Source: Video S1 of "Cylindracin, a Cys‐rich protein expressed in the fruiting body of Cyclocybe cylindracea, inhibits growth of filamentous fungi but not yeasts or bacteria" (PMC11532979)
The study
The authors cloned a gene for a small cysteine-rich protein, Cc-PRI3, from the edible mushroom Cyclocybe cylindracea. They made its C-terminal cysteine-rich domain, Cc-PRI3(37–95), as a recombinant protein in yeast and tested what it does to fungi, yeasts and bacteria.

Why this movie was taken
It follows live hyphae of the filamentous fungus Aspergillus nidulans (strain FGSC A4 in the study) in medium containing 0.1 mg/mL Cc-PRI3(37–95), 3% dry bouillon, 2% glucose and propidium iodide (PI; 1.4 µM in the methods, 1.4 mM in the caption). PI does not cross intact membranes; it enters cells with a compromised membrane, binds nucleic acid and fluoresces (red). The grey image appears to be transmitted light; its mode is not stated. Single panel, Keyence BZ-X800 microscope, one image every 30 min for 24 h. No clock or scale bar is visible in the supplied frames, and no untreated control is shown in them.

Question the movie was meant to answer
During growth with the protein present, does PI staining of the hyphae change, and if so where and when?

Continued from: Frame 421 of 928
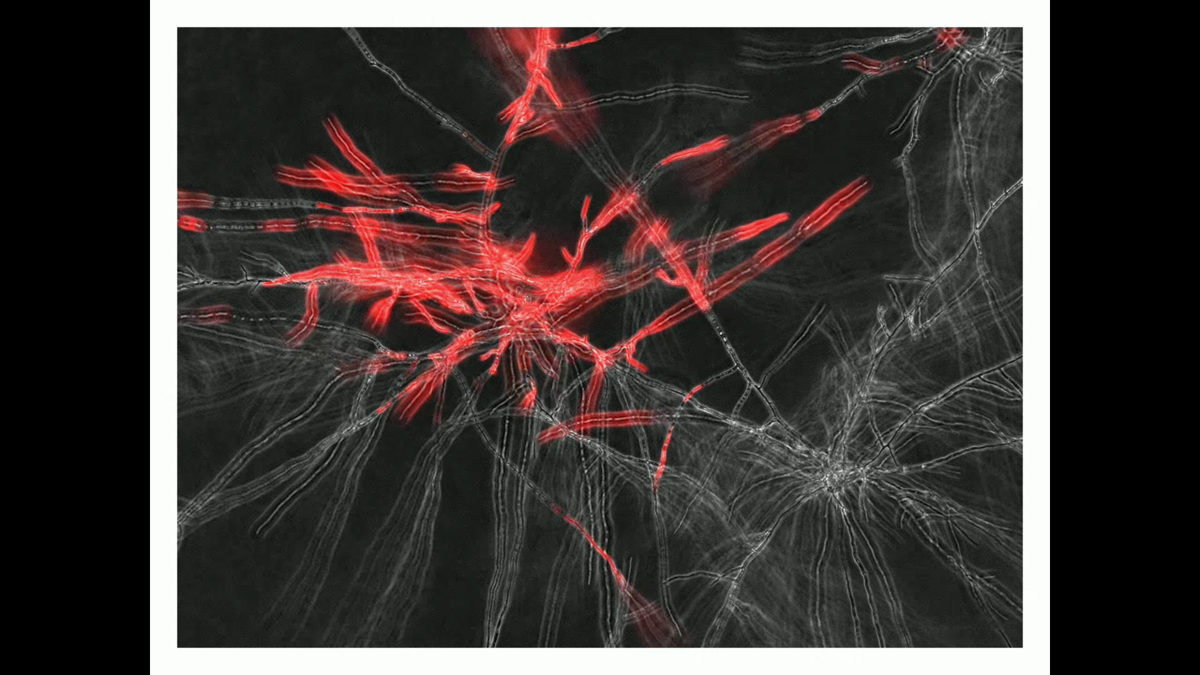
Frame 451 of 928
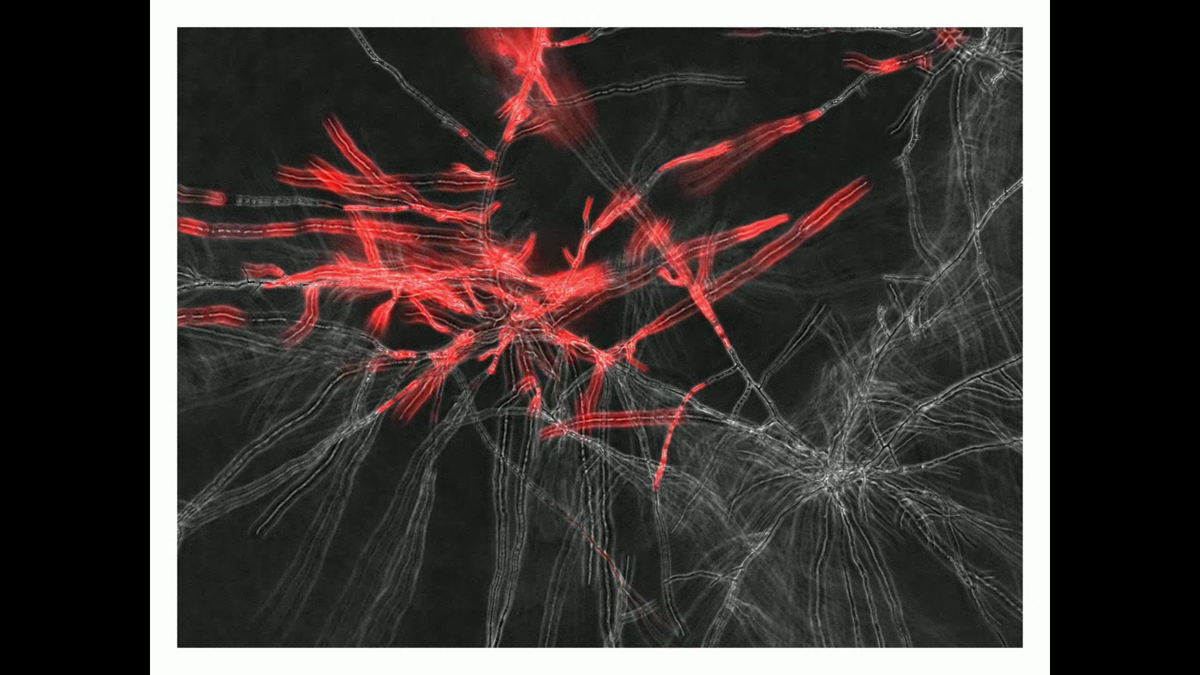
Membrane failure is still joining up around the left-hand colony, mostly by neighbouring compartments failing next to ones already stained. On the long hypha running from the upper trunk toward the lower-right colony, PI now fills a dark stretch that already contained bright granules. Its contents may have been condensing or vacuolating before the membrane opened, although a similarly beaded stretch on an outer hypha remains unstained, so beading does not predict prompt failure.

A neighbouring outer hypha loses its dark gaps, and a short side branch nearby stains. The outlying segment lengthens and brightens, while two short spots strengthen on a hypha joining the upper trunk. The two segments on the thin hypha toward the lower-right colony also merge, yet PI still ends sharply at their far side, consistent with a plugged septum.

In the upper-right colony, the branch near the core brightens. PI keeps draining from the left-hand centre, where the earliest failed hyphae now show as nearly dark outlines, and the far segment below it has almost lost its signal, again possibly through nucleic-acid loss, bleaching or defocus. The lower-right core stays PI-negative.

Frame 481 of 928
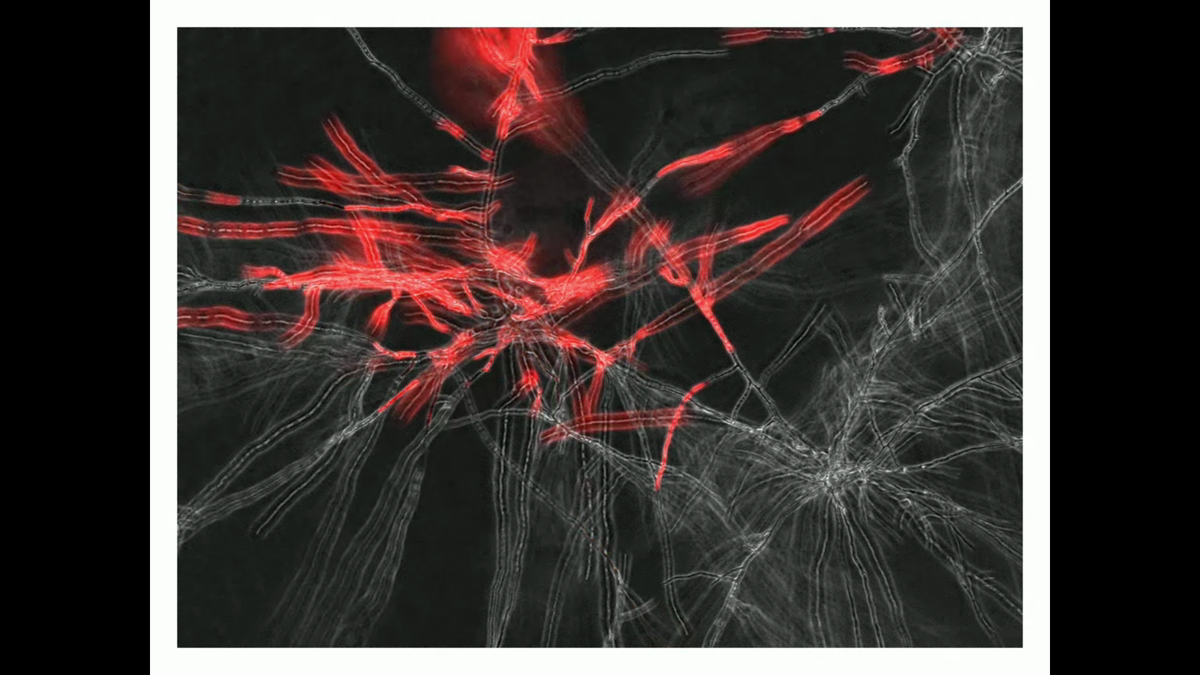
Membrane failure continues at scattered sites in both affected mycelia, with most gains arriving together within about one imaging interval. Beyond the upper trunk, a large diffuse PI signal expands and brightens, probably from failing cells outside the focal plane, so the in-focus hyphae understate the damage. A faintly stained hypha running toward the upper-right colony now shows a strong segment, and the outer of the two spots on the hypha joining the upper trunk lengthens into one. A lower outer hypha loses part of its dark gap, and stain reaches a short stretch beside the left-hand core.

The beaded stretch on an upper outer hypha remains largely PI-negative, though the stained end beside it has changed position, through hyphal movement or altered staining. The far segment below the core has now lost its visible PI, so a single late image would miss that earlier failure. An unstained hypha near the upper trunk swings without clear extension, and the lower-right core stays negative.

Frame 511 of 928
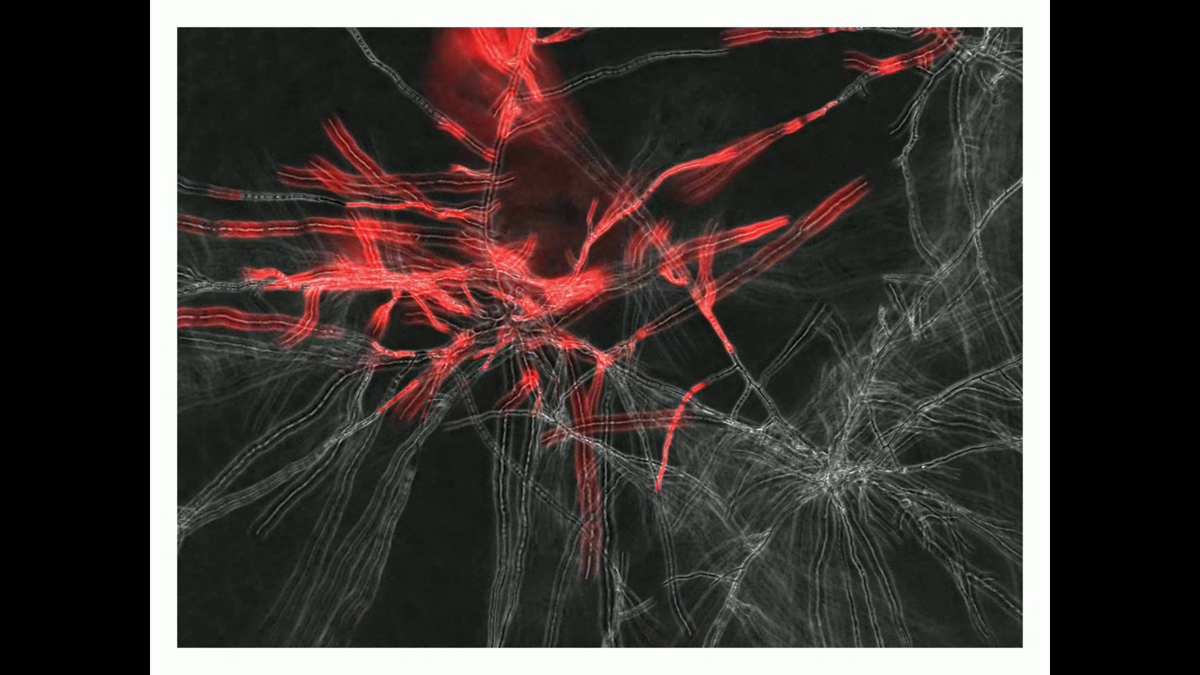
Membrane failure now reaches the free end of a long hypha below the left-hand colony's core, and it does so within a single imaging interval. PI had stopped partway along this arm, which descends from the branch hub on the side facing the lower-right colony; it now marks the stretch beyond, right to the tip. Near-simultaneous failure of neighbouring compartments could do this, or one breach spreading through open septal pores. The tip sits where it did before staining, so extension had stalled before PI entered.

Elsewhere, compartments between earlier segments become positive: the hypha toward the upper-right colony loses its dark gap near the left-hand colony, and the two spots on the hypha joining the upper trunk nearly merge. Faint PI also lengthens along a lower outer hypha. New staining is now only balancing the loss of PI from older failed compartments, so the total stained area has stopped rising.

A weak haze spreads between the upper trunk and core, probably from deeper stained cells, though nucleic acid released by lysed cells is possible. The stained end beside the beaded stretch dims without PI filling that stretch. The lower-right core stays negative.

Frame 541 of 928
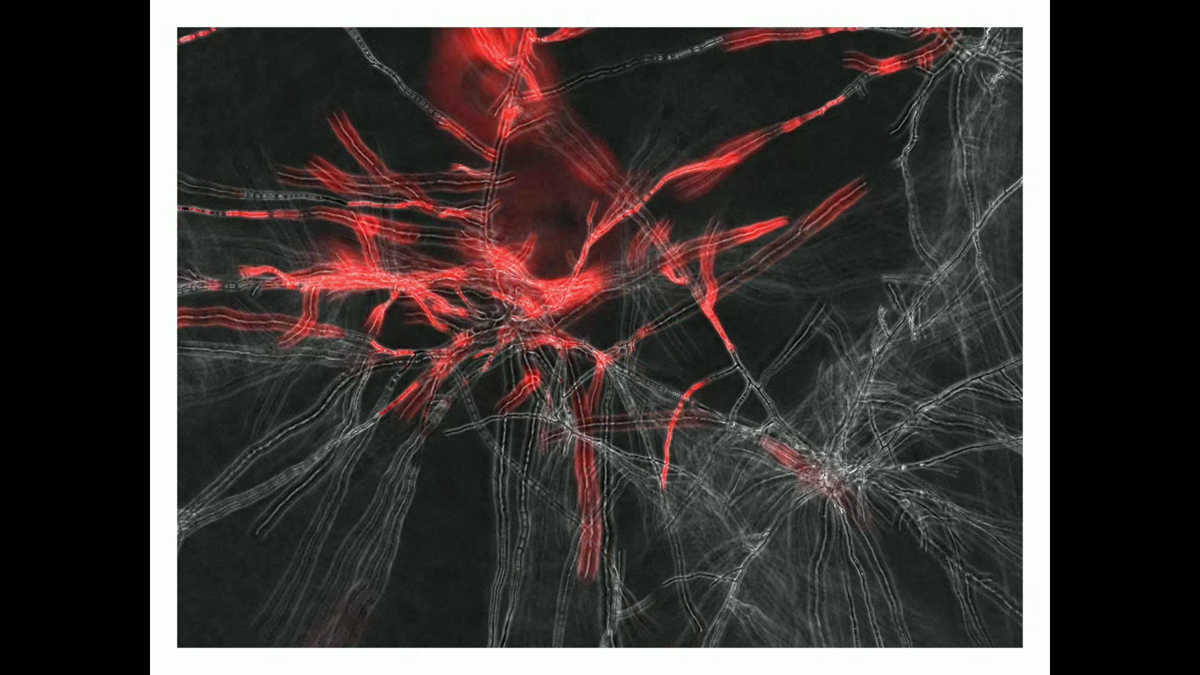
Loss of PI from failed compartments now exceeds new membrane failure for the first time, and the stained area falls by about 7%, even as PI appears at the lower-right colony's core, which had stayed negative throughout. Within one imaging interval, a diffuse stained stretch appears along the side facing the left-hand colony and reaches into the centre. The blur suggests a hypha outside the focal plane, so one from a neighbouring mycelium cannot be excluded. If it belongs here, this colony was delayed rather than resistant; most of its hyphae remain dark.

A side hypha of the upper trunk has swung until its end lies beside a stained hypha of the upper-right colony, and its unstained outer stretch becomes beaded. Its cytoplasm may be condensing or vacuolating before the membrane opens, although refocusing could also reveal beads already present. PI also appears in short stretches of outlying hyphae, and the arm descending below the left-hand core brightens as PI continues to bind.

The cross-hypha below the left-hand core dims, perhaps through nucleic-acid loss, bleaching or defocus. An outer parallel hypha shifts and sharpens, exposing unstained gaps that its blur had hidden, so its damage may be less continuous than it appeared.

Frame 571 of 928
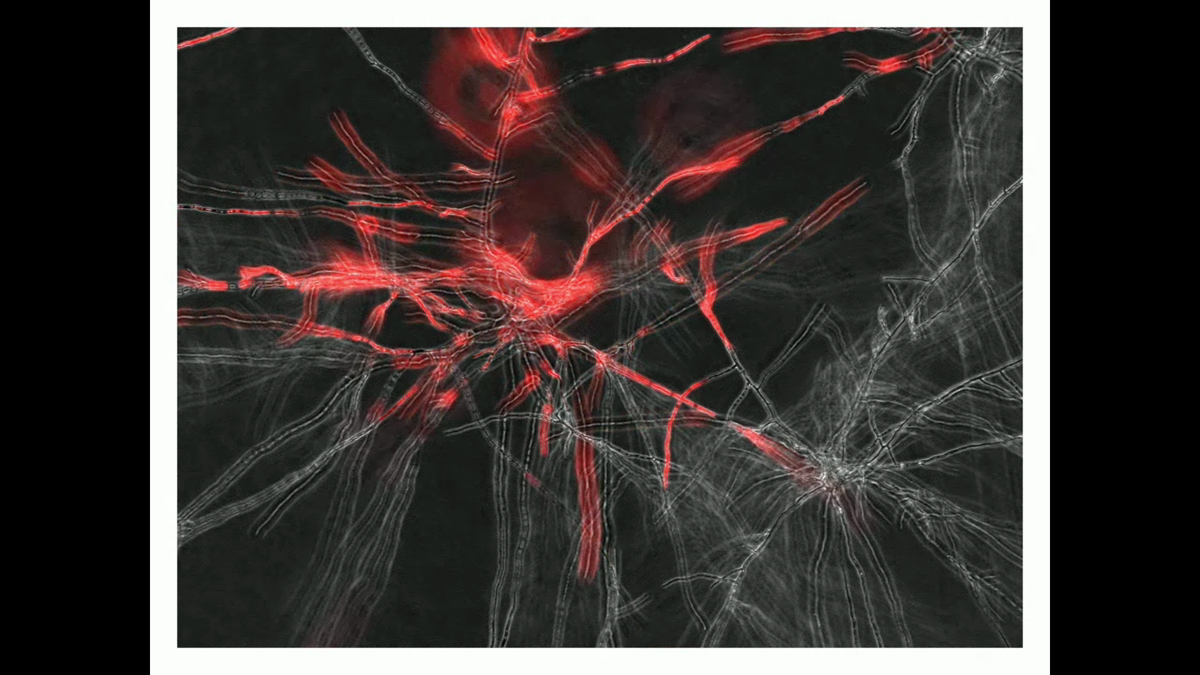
Membrane failure now runs along most of the hypha linking the left-hand colony to the lower-right core, within one imaging interval. PI fills its previously dark stretch and nearly meets the core's stained segment, which brightens and sharpens. That segment may therefore belong to this left-hand hypha, which weakens the case that the lower-right colony itself has begun to fail; its other hyphae stay dark.

The recently beaded side hypha of the upper trunk now stains in patches to its free end, so there internal disorganisation preceded detectable permeability. It has swung clear of the upper-right colony's stained hypha, which shows that the two only overlapped and that this compartment failed on its own rather than by leakage from that neighbour.

A dark gap on an outer hypha fills, and short branches below the left-hand core stain. The cross-hypha there has almost lost its signal, and other early-stained hyphae dim, perhaps through nucleic-acid loss, bleaching or defocus.

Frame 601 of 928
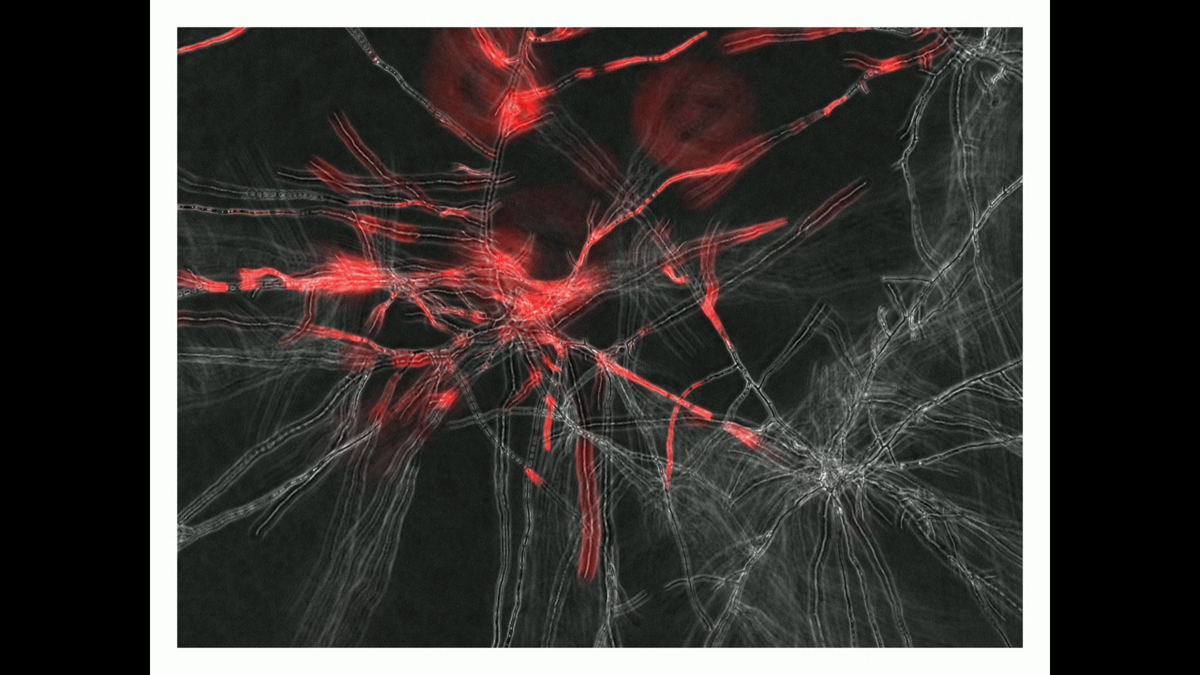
Membrane failure has passed its rapid phase in the left-hand colony: PI is now fading from many failed compartments while only a few sites gain signal. The outer hyphae, the arm descending from the convergence point and the long hypha in open medium all weaken, yet their tubular outlines persist and their free ends stay put. The walls therefore seem to outlast the nucleic acid that holds PI, although bleaching could contribute.

New gains are local. A faint segment on a thin hypha below the core becomes strong, though this hypha also sharpens, and the upper trunk's branch point brightens. A diffuse disc beyond the trunk intensifies as the haze above the core wanes. Their rounded limits favour defocused stained cells over free nucleic acid.

Stain no longer reaches the lower-right core; only a segment outside it remains. Such quick loss suggests a hypha shifted or defocused, or lost its nucleic acid, so that colony's own failure remains unproven.

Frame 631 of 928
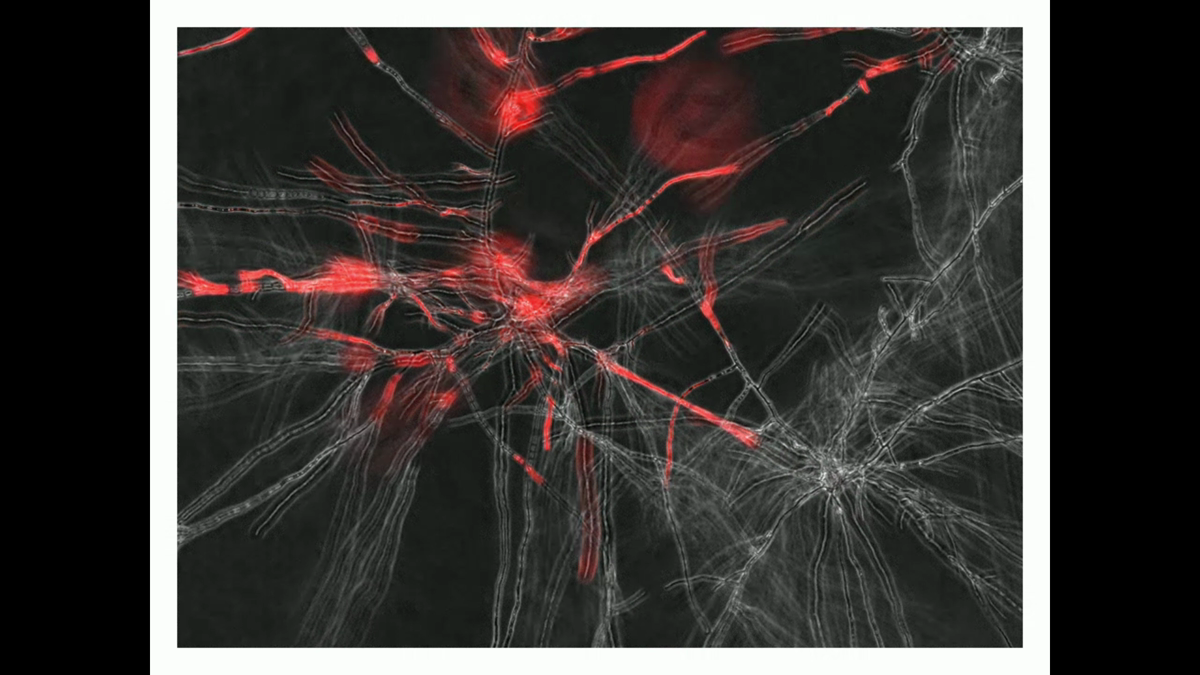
Membrane failure continues only in scattered compartments while older failed ones lose PI, with most changes arriving together within one imaging interval. PI closes the last dark gap on the hypha reaching from the left-hand colony's branch hub toward the lower-right core. The segment outside that core therefore probably belongs to this left-hand hypha. The lower-right core is still PI-negative, and this colony has shown no certain failure of its own, although the long stained hypha between it and the upper trunk could belong to either colony.

A hypha joining the upper trunk gains a strong short segment where only faint specks had shown, and a side branch near the upper-right core stains. On the thin hypha below the left-hand core, PI extends back toward the colony, consistent with the neighbouring compartment failing next.

The long hypha in open medium has lost almost all its PI, yet its wall and tip stay in place. Nucleic-acid loss or bleaching could explain this, but weak haze vanishes at the same step, so focus or image processing may exaggerate the fading.

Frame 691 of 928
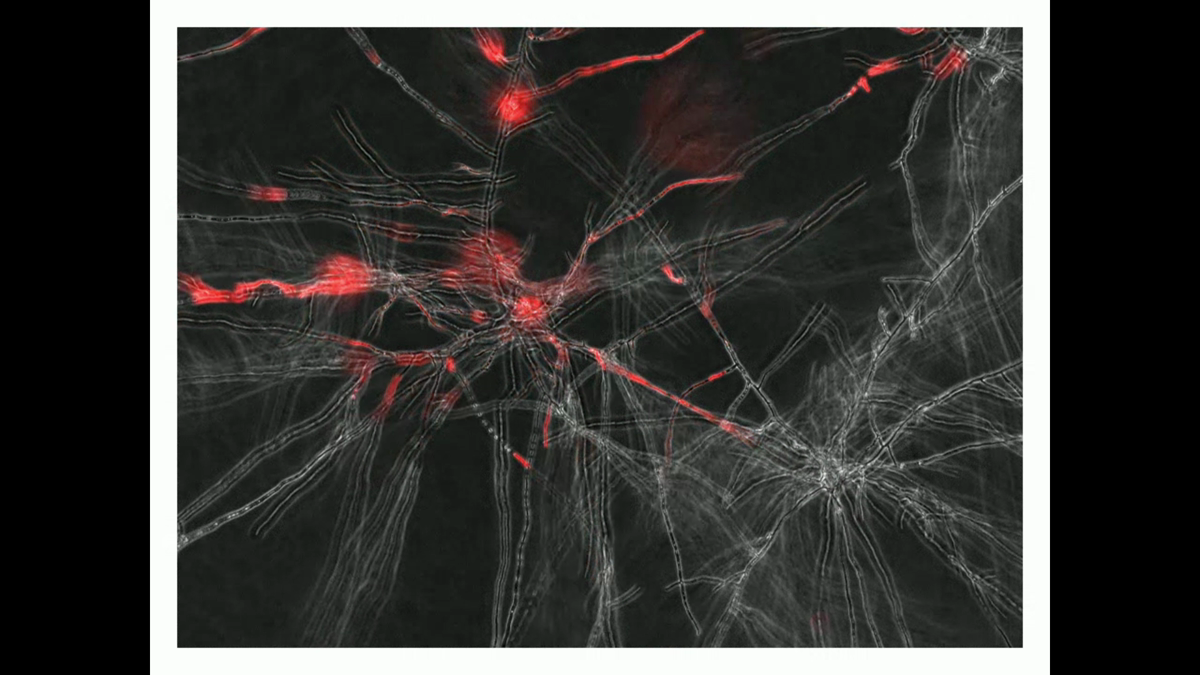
Loss of PI from cells that failed earlier now far outpaces new membrane failure in the left-hand colony. The arm descending below the core loses nearly all its stain, mostly within one imaging interval, while outer parallel hyphae and the hypha toward the lower-right core fade more gradually. Much of the colony's centre also fades, leaving compact bright foci there and in a thick outer bundle. Signal therefore disappears at different rates in different compartments, which uniform bleaching or image processing cannot fully explain. Nucleic-acid breakdown or leakage is a likely cause, although focus and overlapping stained cells may contribute. Most emptied hyphae keep their outlines, so walls still outlast their contents.

Some compartments still fail. A short segment of the long-beaded upper outer hypha stains abruptly, showing that visible disorganisation can long precede PI entry. Signal also strengthens beside the upper-right core. On the thin hypha below the left-hand core, the stained segment shortens while the stretch leading back to the core becomes beaded, perhaps through cytoplasmic condensation or refocusing.

The lower-right core remains PI-negative; one faint, blurred spot below it is too weak to establish failure there.

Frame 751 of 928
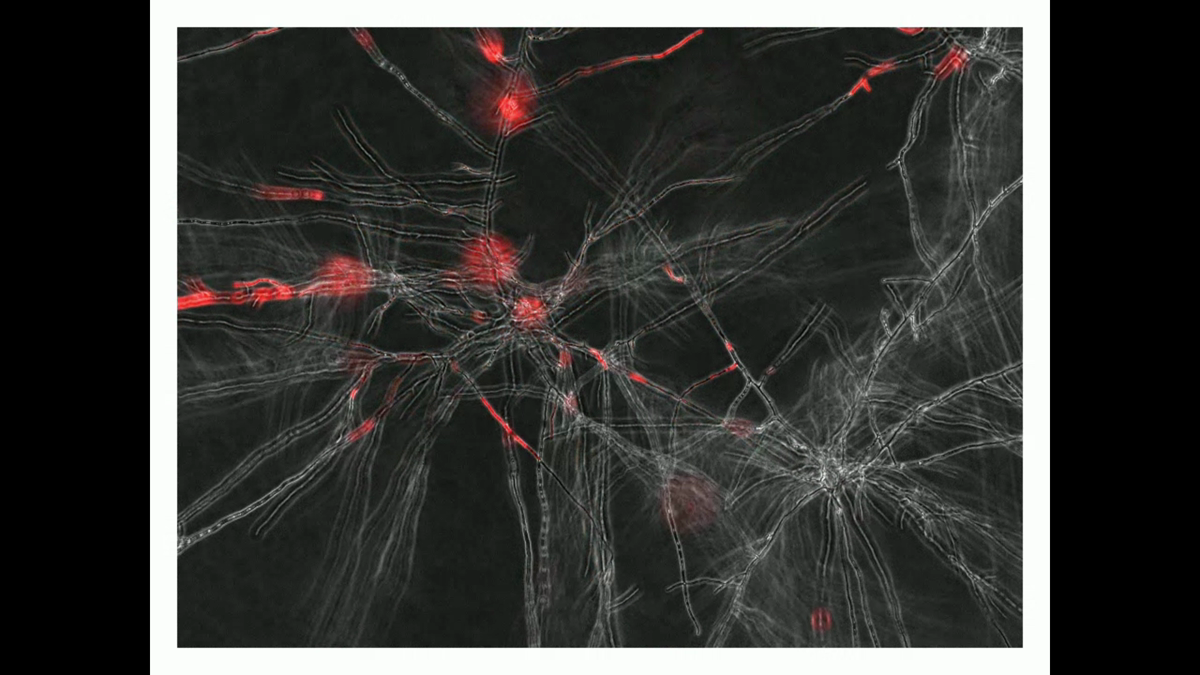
Internal disorganisation is now followed by membrane failure in two beaded compartments. On the thin hypha below the left-hand core, PI first marks separate granules in the beaded stretch, then fills it almost continuously, so the beading was probably condensed or vacuolated cytoplasm rather than only refocusing. On the upper outer hypha, PI appears at the far end of the beaded stretch before the gap beside the older stained segment fills. The sequence argues against simple leakage from that neighbour, and this beading long preceded permeability.

Between the colonies, a diffuse stained patch appears abruptly, probably an out-of-focus cell. The faint spot below the lower-right core persists and strengthens into a small ring, now a more credible local failure among that colony's radiating hyphae, though its parent cell is unresolved. The core stays PI-negative.

Meanwhile the hypha toward that core breaks into fading segments, and the arm above the left-hand centre loses nearly all PI while keeping its outline, consistent with continued nucleic-acid loss.

